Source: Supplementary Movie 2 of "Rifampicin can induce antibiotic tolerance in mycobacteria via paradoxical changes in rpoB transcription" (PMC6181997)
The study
The authors expose mycobacteria to the antibiotic rifampicin, which inhibits transcription by targeting RpoB, the β subunit of RNA polymerase. They follow single cells and ask how individual cells respond to the drug and how the rpoB gene is regulated.

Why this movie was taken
It follows two reporters in the same live Mycobacterium smegmatis cells before and after rifampicin. Red is RpoB-mApple, the RpoB protein tagged at its native chromosomal site. Green is mEmerald driven by a copy of the rpoB-rpoC promoter region, a reporter of transcription from that promoter. Panels: left, merge; middle, red; right, green. Cells are in a microfluidic chamber at 37 °C under widefield fluorescence, first in plain 7H9 medium, then in 7H9 with rifampicin (printed label changes from 7H9 to 7H9+RIF; the methods give the switch at about 8 h). The dose for this movie is not stated; the methods list 10, 20 or 30 µg/ml. Printed clock 0 to 40.75 h, about 15 min per frame. Scale bar 5 µm.

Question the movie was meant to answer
What happens to the red and green signals, and to the cells themselves, after rifampicin is added, and does it differ between cells?

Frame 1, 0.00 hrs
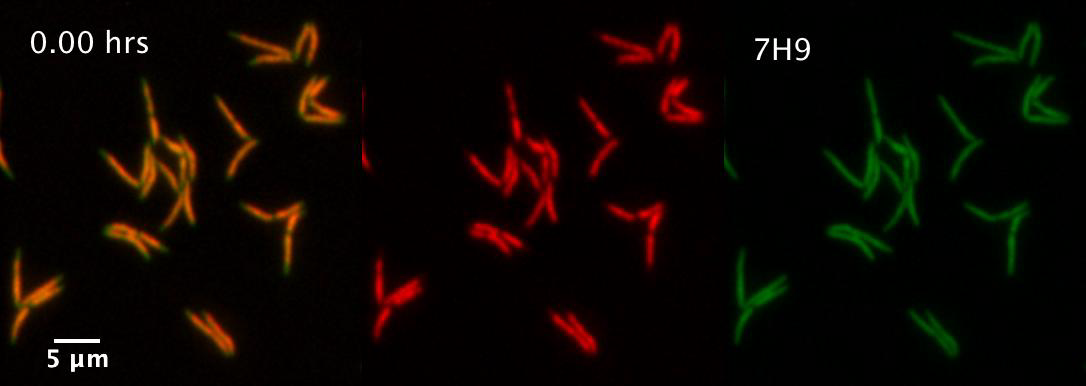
These *Mycobacterium smegmatis* cells are in drug-free 7H9, and their arrangement suggests a recently dividing population. Many lie in pairs or small clusters joined end to end at sharp angles, as expected for mycobacteria, whose daughters snap into a V when the shared wall breaks. Growth itself, which in this genus occurs at the poles, cannot be judged from one frame.

RpoB is the β subunit of RNA polymerase, so RpoB-mApple reports how much of this subunit each cell holds and where. It fills the cell body but stops short of many poles, where only mEmerald remains. That fits polymerase bound to the nucleoid while free mEmerald spreads through the cytoplasm. mEmerald reports output from the rpoB-rpoC promoter, but as a probably stable protein it integrates past expression and falls mainly by dilution as cells grow.

Rifampicin binds RpoB and blocks the nascent RNA after a few nucleotides. The experiment therefore asks whether cells can still raise expression of the drug's own target, which itself requires working polymerase, and whether they differ in doing so. For now every cell carries both signals, mEmerald modestly, with only mild differences between cells: this is the baseline before the drug.

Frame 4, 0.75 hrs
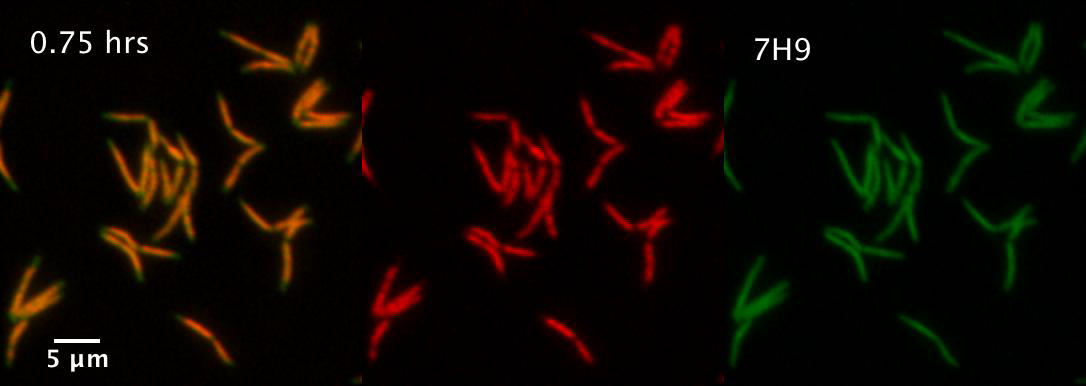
The population is growing and dividing in drug-free medium, so rifampicin will meet active cells. In the central cluster, a straight rod whose RpoB-mApple was already split by a gap is kinked by 0.25 h and bent to about a right angle by 0.50 h. The upper arm of the neighbouring V bends more gradually at a similar gap. These bends fit daughters hinging apart: in other work on mycobacteria, the outer wall over a finished septum tears on one side and the daughters snap. The RpoB gaps probably mark separated nucleoids with little polymerase between them. Several cells also lengthen modestly, confirming growth, though not which pole is growing.

The lowest pair becomes a single bent chain by 0.25 h. One cell may have been washed away while the other bent, or the pair may have swung open.

Both reporters persist in all remaining cells, with no clear change in level. Ongoing synthesis is apparently offsetting dilution by growth, as expected of a steady baseline.

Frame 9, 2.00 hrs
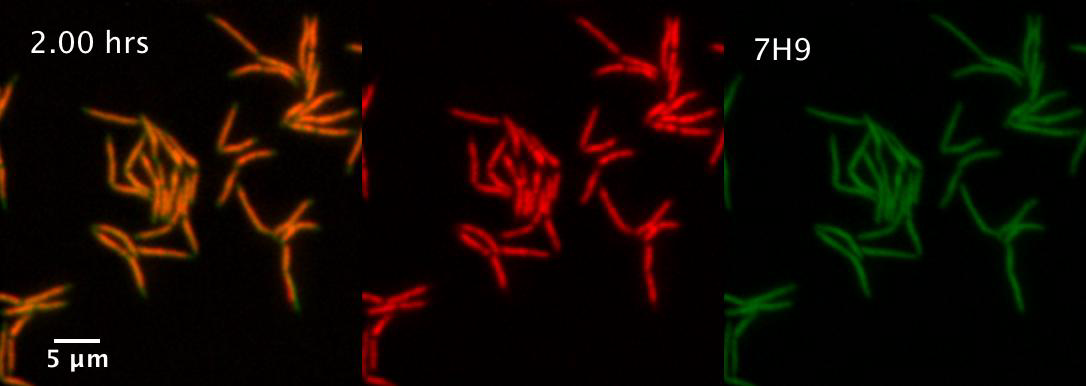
The bacteria are still growing and splitting without drug, and reporter output keeps pace. One cell beside the small group below the central cluster lengthens by roughly a third, consistent with the near three-hour doubling known for this species, although the movie does not settle which pole adds most of the wall.

V-snapping repeats across the field. A rod at the edge of the central cluster stays straight until 1.25 h, kinks by 1.50 h and reaches about a right angle by 2.00 h; its neighbour bends similarly. In the V to the right of the cluster, both arms have bent and the original vertex opens, leaving two smaller Vs. A later division has probably split each arm while the older junction gave way.

The lowest chain bends again, then leaves the field by 1.50 h, probably moved by flow or growth rather than lysed. Both reporters persist in every remaining cell. The field-wide flicker in RpoB-mApple is probably focus or illumination, not regulation.

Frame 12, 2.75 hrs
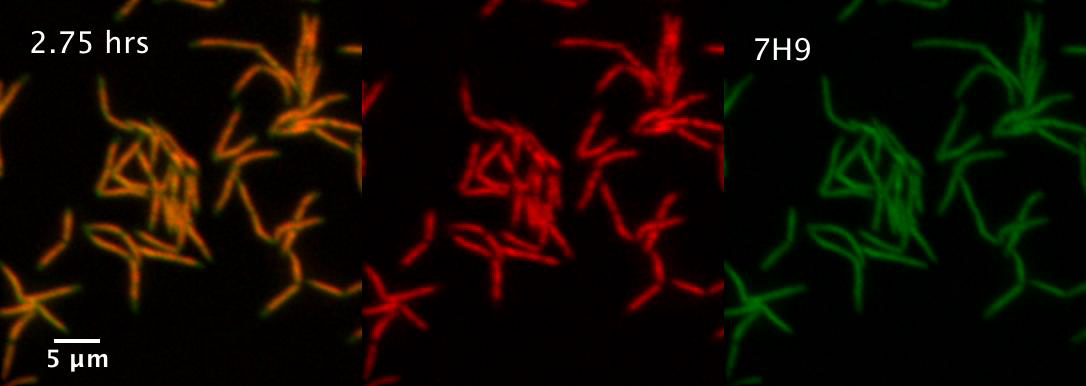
The cells are still cycling without drug, and the timing of the snaps shows how the division sites give way. The rod projecting from the top of the central cluster stays straight through 2.50 h, with RpoB-mApple interrupted along its length, then bends sharply by 2.75 h. That is within one frame interval, as expected if stress stored in the outer wall is released when it tears. The paired rods hanging from the right-hand group instead bend over several frames, probably because that junction yields partially or the daughters push apart as they grow. The V at the left edge of the central cluster also closes to a sharper angle.

New cells arrive rather than being born here: a pair lodges beside the lower-left group by 2.50 h and hinges further, and another enters from the right. One at the top edge at 2.25 h moved between the two exposures, offsetting its reporters. Such drifting cells support flow as the cause of the earlier losses.

Neither reporter changes beyond field-wide flicker, so the baseline holds.

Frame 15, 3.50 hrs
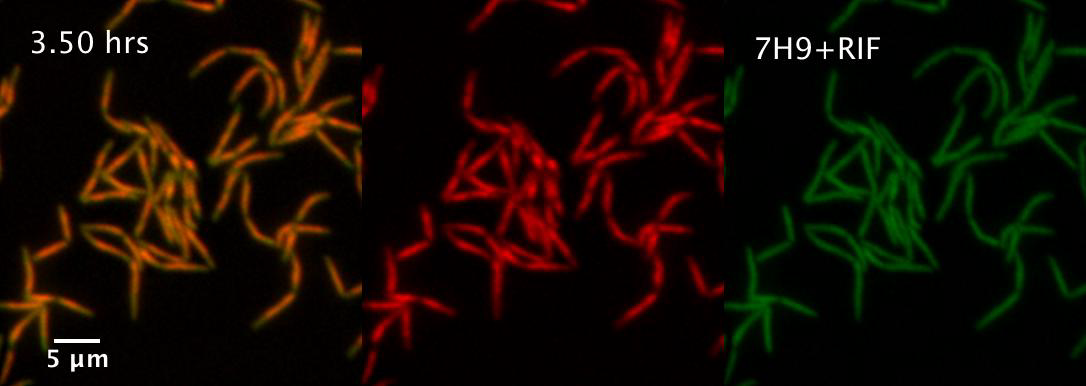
The cells now meet rifampicin: the medium label changes by 3.00 h, so the movie's clock probably starts partway through the roughly 8 h drug-free period. The drug should block initiating polymerases quickly once inside, but the cells look much as before in this first half hour, apart from continued separation. The long rod reaching left from the right-hand group is nearly straight at 2.75 h, bows by 3.00 h and has a second bend by 3.25 h. Above it a rod swings out of the bundle, and the neighbouring arcs part by 3.50 h. These divisions were probably already committed; existing proteins and wall enzymes can finish them without new transcripts. A few central rods lengthen slightly.

Neither reporter changes beyond flicker. Both proteins outlast their mRNA, so steady signal does not show that transcription continues. Compact RpoB-mApple spots at the central cluster's edge could be early nucleoid condensation, or merely overlapping cells.

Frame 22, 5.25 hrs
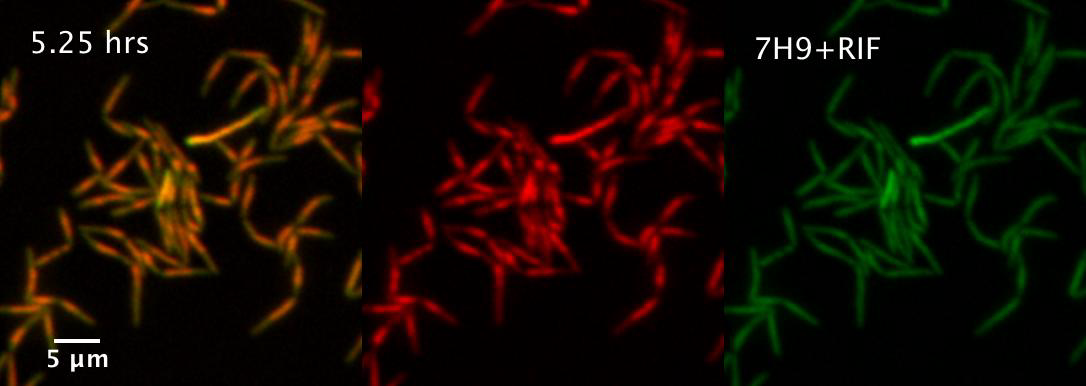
A few cells now answer rifampicin by making more of its target while most stall. The long arm of the V between the central cluster and the right-hand group swings open by 4.00 h, then from about 4.50 h gains both mEmerald and RpoB-mApple through 5.25 h. It also lengthens by roughly a third, so new synthesis must outpace dilution. Its partner in the V, born in the same snap before the drug, stays dim, so the response separates even recent sisters. One or a few cells inside the cluster brighten similarly; overlap could exaggerate these, but not the isolated rod.

Rising mEmerald points to renewed rpoB-rpoC promoter output, and rising RpoB-mApple shows that the protein accumulates too. In other work on this species, rifampicin can raise rpoB-rpoC expression by silencing an upstream promoter that restrains a stronger one beside it (PMC7242378). Some polymerase must still be transcribing for that to happen, probably because these cells admit less drug or raised RpoB early; a resistant mutant is not excluded.

Most neighbours stay dim and barely lengthen. A rod beside the V kinks by 4.00 h, probably finishing a committed division, and snapping then becomes rare. RpoB-mApple looks shorter and more segmented in many dim cells, perhaps as nucleoids compact when transcription fails.

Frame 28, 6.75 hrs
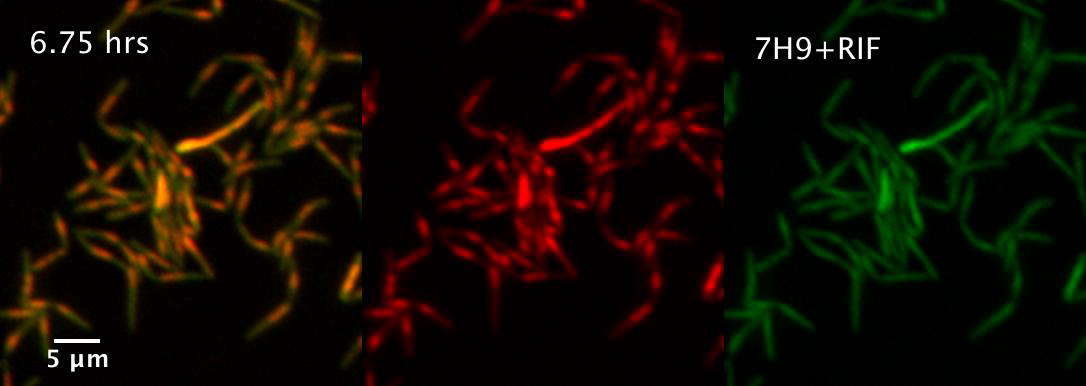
The split deepens: the few responding cells keep building RNA polymerase subunit while most of the population stays arrested and begins to lose it. The long rod between the central cluster and the right-hand group gains RpoB-mApple through about 5.75 h and then holds it, while lengthening modestly toward the cluster. Holding the level in a growing cell requires continued synthesis. The bright cell or pair inside the cluster behaves similarly but hardly lengthens, so high RpoB does not by itself mean fast growth.

In both places mEmerald stays high but rises less than RpoB-mApple. Slower mApple maturation could explain this lag, as could added output from the native locus; promoter activity alone does not settle it.

RpoB-mApple nearly fills the long rod, probably because excess subunit spreads beyond the nucleoid. Its free end looks swollen, though brightness may exaggerate that. A third responder appears at the right edge: of two cells that arrived there as a V before the drug, one brightens in both reporters from about 5.50 h while the other stays dim. Dim cells across the field keep segmented RpoB-mApple inside evenly spread mEmerald, so they have not visibly lysed. Their mean RpoB-mApple has dropped by about a quarter since 4.00 h, whereas mEmerald hardly changes; without growth to dilute it, turnover or bleaching of RpoB-mApple is no longer being made good by synthesis.

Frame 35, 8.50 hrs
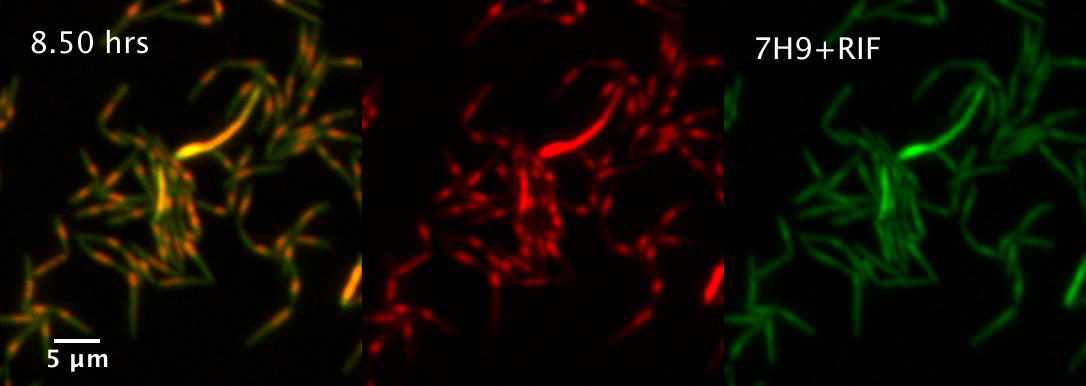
The responding cells keep drawing on the rpoB-rpoC promoter, while the arrested majority loses RNA polymerase subunit and packs what remains more tightly. In the long rod mEmerald now climbs, most clearly from about 8.00 h, and spreads brightly along the whole cell, while RpoB-mApple stays high. The earlier lag in mEmerald therefore did not mean the promoter had shut off. The rod also lengthens slightly and bows as its far part swings up beside the dim arc; growth against the cluster probably bends it. Its end at the cluster stays swollen, so the widening is probably real, perhaps from disturbed wall synthesis.

The bright cells inside the cluster diverge from this: their RpoB-mApple narrows from a broad wedge to a thin streak, while mEmerald holds or rises. Overlapping cells sliding apart could explain the narrowing better than loss of RpoB. The responder at the right edge also brightens in both reporters.

Dim cells hardly lengthen. Their mean RpoB-mApple is now little more than half its level at the start of rifampicin, while mEmerald has lost only about a tenth, and what is left contracts into short, rounded spots. Nucleoid compaction would gather DNA-bound polymerase this way, although sharper focus at 8.50 h exaggerates the spots. The DNA itself is not labelled, and in *E. coli* rifampicin contracts nucleoids within minutes but leaves them expanded by 20 to 30 minutes (PMC4488752), so lasting compaction here is a guess.

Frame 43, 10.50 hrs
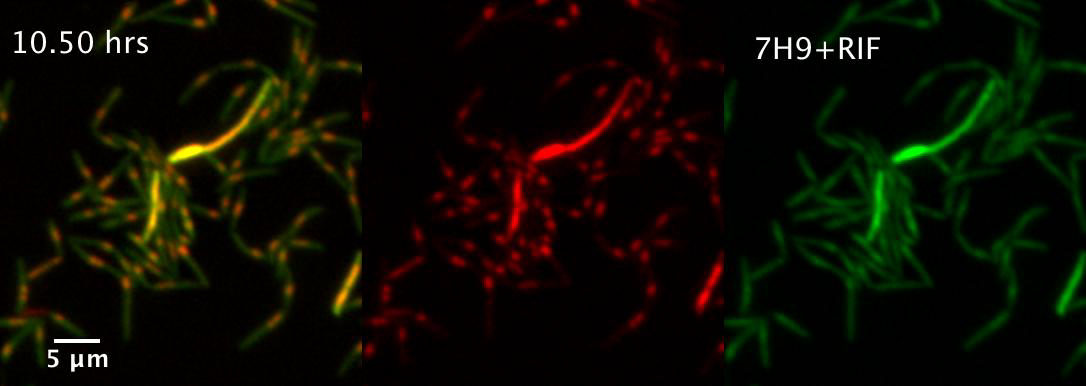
The responders are now elongating under rifampicin as well as accumulating its target. The long rod gains roughly a fifth in length, its far end extending past the dim arc. Its swelling, blunt at the tip at 8.50 h, becomes a bulge behind a tapering end, as if that pole resumed laying down wall of normal width, although a shape change alone could do this.

The bright cluster cell, which hardly lengthened earlier, now extends by roughly a third while both reporters stay high and mEmerald strengthens, so its earlier narrowing was probably not loss of RpoB; some extension may be sliding from under neighbours. High RpoB thus precedes growth here, consistent with restored transcription but not proof of it.

In arrested cells RpoB-mApple keeps falling and shrinks into smaller, rounder foci, while mEmerald still fills most of them. One rod in the lower-left group fails differently: it loses nearly all its mEmerald between 9.75 and 10.00 h, within one frame, yet keeps its shape and its RpoB-mApple, and stays that way in every later frame of this interval. Sudden loss of the soluble reporter alone suggests that its membrane was breached, emptying the cytoplasm while polymerase held on the nucleoid remained. Some arrested cells are therefore probably dying rather than only paused.

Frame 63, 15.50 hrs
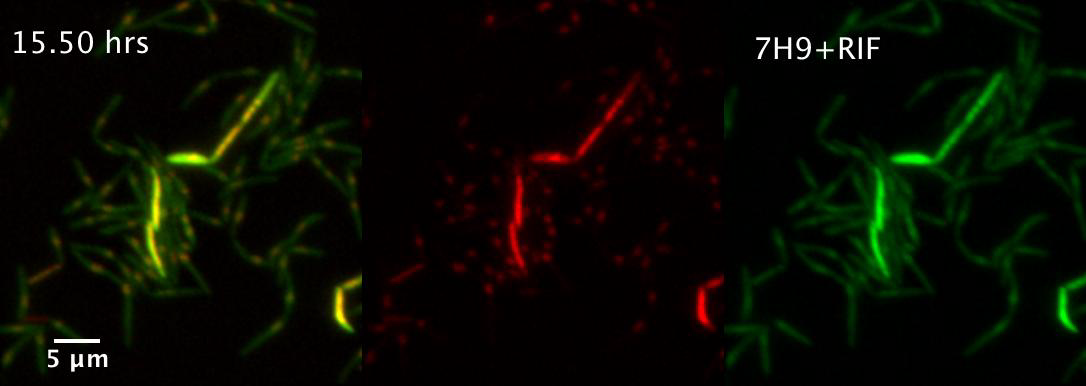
The responders now complete division under rifampicin, so recovery reaches the cell cycle. The bright cell at the right edge bends into a V by 11.25 h, and its lower daughter then lengthens again. The long rod, still a smooth arc at 13.50 h, has hinged sharply by 13.75 h where its bulge narrowed. That bulge is therefore a short daughter of about 5 µm, against a sister more than twice as long; I earlier treated both as one cell. The cluster cell gains an RpoB-mApple gap by 12.00 h and a break in mEmerald by about 13.25 h, then offsets there, as expected of separating daughters. It grows from about 8 to 11.5 µm before splitting, and the pair reaches nearly 13 µm.

The long rod's sisters differ: the short one keeps brighter mEmerald. Soluble mEmerald would even out within shared cytoplasm, so a septum probably separates them, although greater cell thickness contributes. RpoB-mApple in the long sister becomes segmented by 14.75 h and fades, and it fades in the short one too. Their joint length has stayed near 17 µm since about 12.50 h, so dilution by growth cannot explain this; falling synthesis with RpoB turnover or bleaching can. This lineage has divided but may already be stalling.

Arrested cells do not visibly lengthen, and their RpoB-mApple foci fade while mEmerald persists; RpoB turnover is possible, but bleaching or focus could contribute.

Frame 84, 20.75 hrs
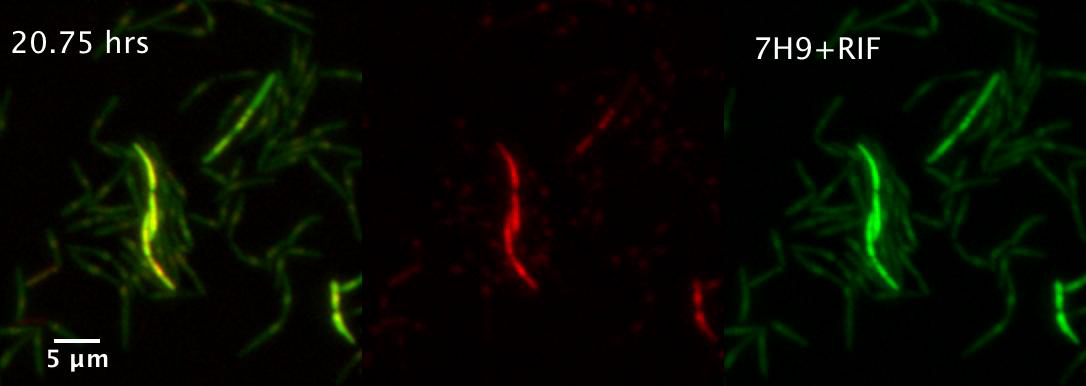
The responders now part ways: the cluster pair stays productive under rifampicin, the long rod's two daughters falter, and the right-edge cells divide once more before they too begin to fail. The cluster pair extends from about 13 to 18 µm, sliding past each other where they overlap, and keeps RpoB-mApple high. A notch in the upper cell's mEmerald appears around 18.00 h and sharpens by 20.00 h; because soluble mEmerald is interrupted, a new septum is likely. The lower cell gains an RpoB-mApple gap by about 19.25 h, probably the start of the same step.

At the right edge the lower daughter grows, hinges by 17.25 h and shows a clear break by 18.50 h, a second round of division. Growth then stops, and RpoB-mApple there falls to little more than half its 15.50 h level while mEmerald stays bright.

The long rod's short daughter loses RpoB-mApple while staying bright in mEmerald, then vanishes between 19.25 and 19.50 h. Lysis or detachment by flow could explain so sudden a loss. Its sister hardly lengthens yet also keeps losing RpoB-mApple. Reduced synthesis with RpoB turnover is the likely cause, with bleaching contributing; persistent mEmerald may simply be old protein.

Arrested cells remain the same size as their RpoB-mApple foci dim further.

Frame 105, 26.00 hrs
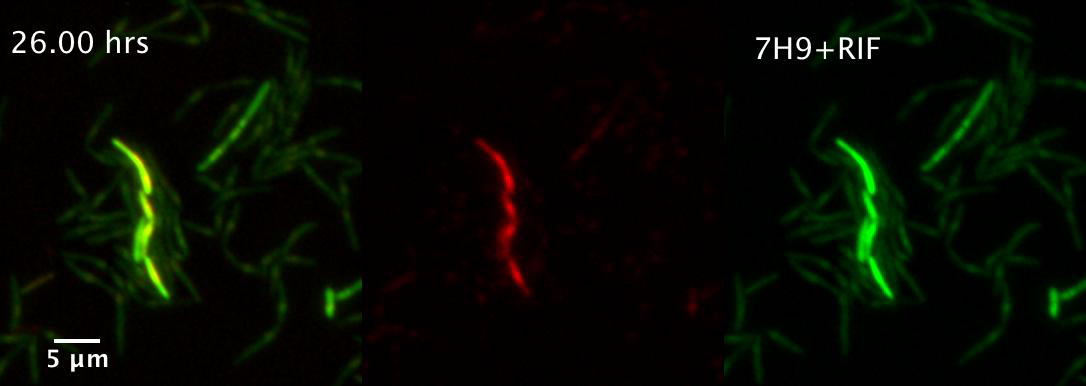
The cluster responders complete another round of division under rifampicin, so their recovery now spans generations, while the other responders fail. The upper cell's mEmerald notch becomes a clear offset by 23.50 h, its daughters slipping past each other, which confirms the septum I suspected. The lower cell kinks by 23.50 h and separates further by 26.00 h, so the pair has apparently become four cells. Most of the growth behind these divisions came before this interval; now the chain gains only about a seventh in length, mostly at its upper free end. All four keep high mEmerald, but the overlapping inner daughters have less RpoB-mApple relative to it.

The right-edge cells no longer grow, and their RpoB-mApple fades steadily to well under half of its 20.75 h level. The lower one vanishes between 24.50 and 24.75 h, by lysis or detachment. The long rod's surviving daughter stays the same length, nearly loses RpoB-mApple and now dims in mEmerald too. Without growth to dilute it, this suggests failing synthesis with protein loss or bleaching. An early rise in RpoB therefore does not guarantee lasting growth, even in cells that have already divided.

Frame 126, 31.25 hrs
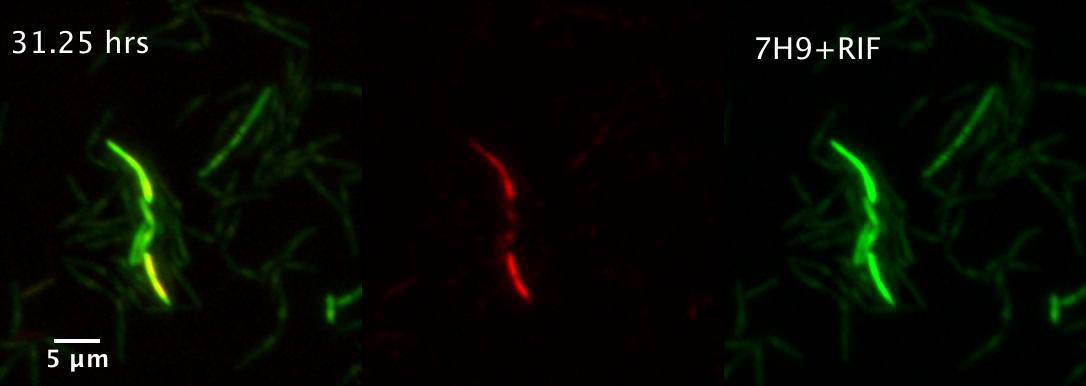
The four cluster cells now split by lineage position: the two outer daughters keep making RNA polymerase subunit under rifampicin, while the two inner ones fall behind. The lower outer cell gains RpoB-mApple by 28.50 h, holds it along nearly its whole length, and lengthens slightly. The upper outer cell also extends a little at its free end, though its RpoB-mApple becomes weighted toward the inner end while mEmerald stays bright throughout. The inner daughters do not visibly lengthen; their RpoB-mApple shrinks to faint spots and mEmerald dims. Shared bleaching cannot explain this contrast between sisters, so reduced synthesis with protein loss is more likely.

If the chain kept its order, the outer cells inherited the older poles. In other work on mycobacteria, the old pole elongates faster than the new one (PMC10928101), so daughters start unequal in size and growth rate (PMC5871693) and respond unequally to stress (PMC9678360). Unequal inheritance may therefore contribute here.

The long rod's surviving daughter remains the same length, with almost no RpoB-mApple and patchy, fading mEmerald. The arrested cells also dim without visible growth.

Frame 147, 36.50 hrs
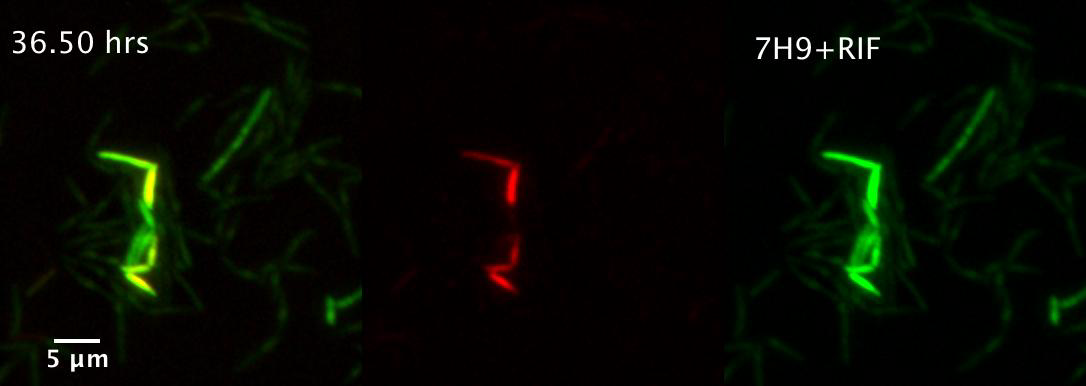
The two outer cluster cells now divide under rifampicin, so recovery extends into another generation while drug remains. Both are smooth at 33.00 h; the lower snaps by 33.25 h and the upper by 33.50 h, each within one frame. In the lower cell a dip in both reporters marks the future break by 32.75 h, so a septum had already formed before the outer wall gave way. The upper lineage extends by roughly a third in total, from about 8 to 10 µm, and the lower by perhaps half or more, although overlap hides its inner end. Growth therefore accompanies this round. By 36.00 h the inner one of the two new lower daughters has bent again, probably a further V-snap, since RpoB-mApple is interrupted there too; such a short gap suggests that its septum was already forming.

The upper sisters are unequal: the inner one gains RpoB-mApple and stays bright in mEmerald, while the outer one is weaker in RpoB-mApple. That skew preceded the snap, though mEmerald there is too near its display maximum to show whether a septum already divided the cell. Because the outer sister presumably holds the older pole, old-pole inheritance alone does not predict high RpoB.

The older inner daughters, the long rod's survivor and the arrested cells still show little RpoB-mApple and no clear growth.

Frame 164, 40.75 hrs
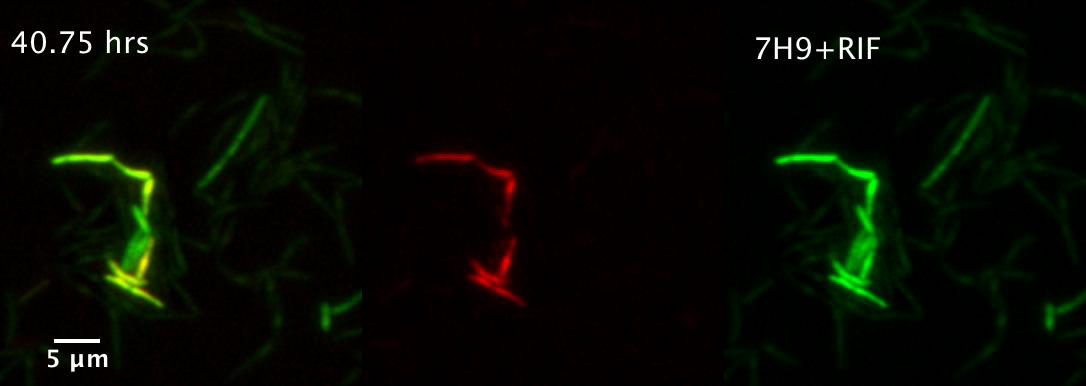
Both outer lineages are now growing under rifampicin, one visibly divides again, and RpoB-mApple dilution becomes plausible. The upper inner sister, brightest in RpoB-mApple at 36.50 h, hinges near its middle by 38.50 h and nears a right angle by 40.00 h. Its two daughters together span nearly twice its earlier visible length, about 4.4 to 8.4 µm, though part may have slid from under neighbours, and they push the outer sister outward. Their RpoB-mApple falls to roughly half and becomes segmented in the daughter nearer the cluster, as expected if growth spreads the excess and polymerase follows separating nucleoids. The outer sister lengthens by only about a tenth, and its RpoB-mApple recovers slightly. The thin link to it may be a narrow new pole.

The lower outer cell lengthens by well over half, from about 4 to 6.6 µm, and slims as its RpoB-mApple weakens, again as growth would dilute it. Its neighbour extends across it, supporting the separation suspected at 36.50 h, while that neighbour's own sister gains RpoB-mApple through about 39.00 h.

The older inner sisters, the long rod's survivor and the arrested cells do not visibly grow. Early RpoB rise thus preceded recovery without ensuring it; unequal outcomes among close relatives argue against one mutation inherited from the start, though later resistance remains possible.

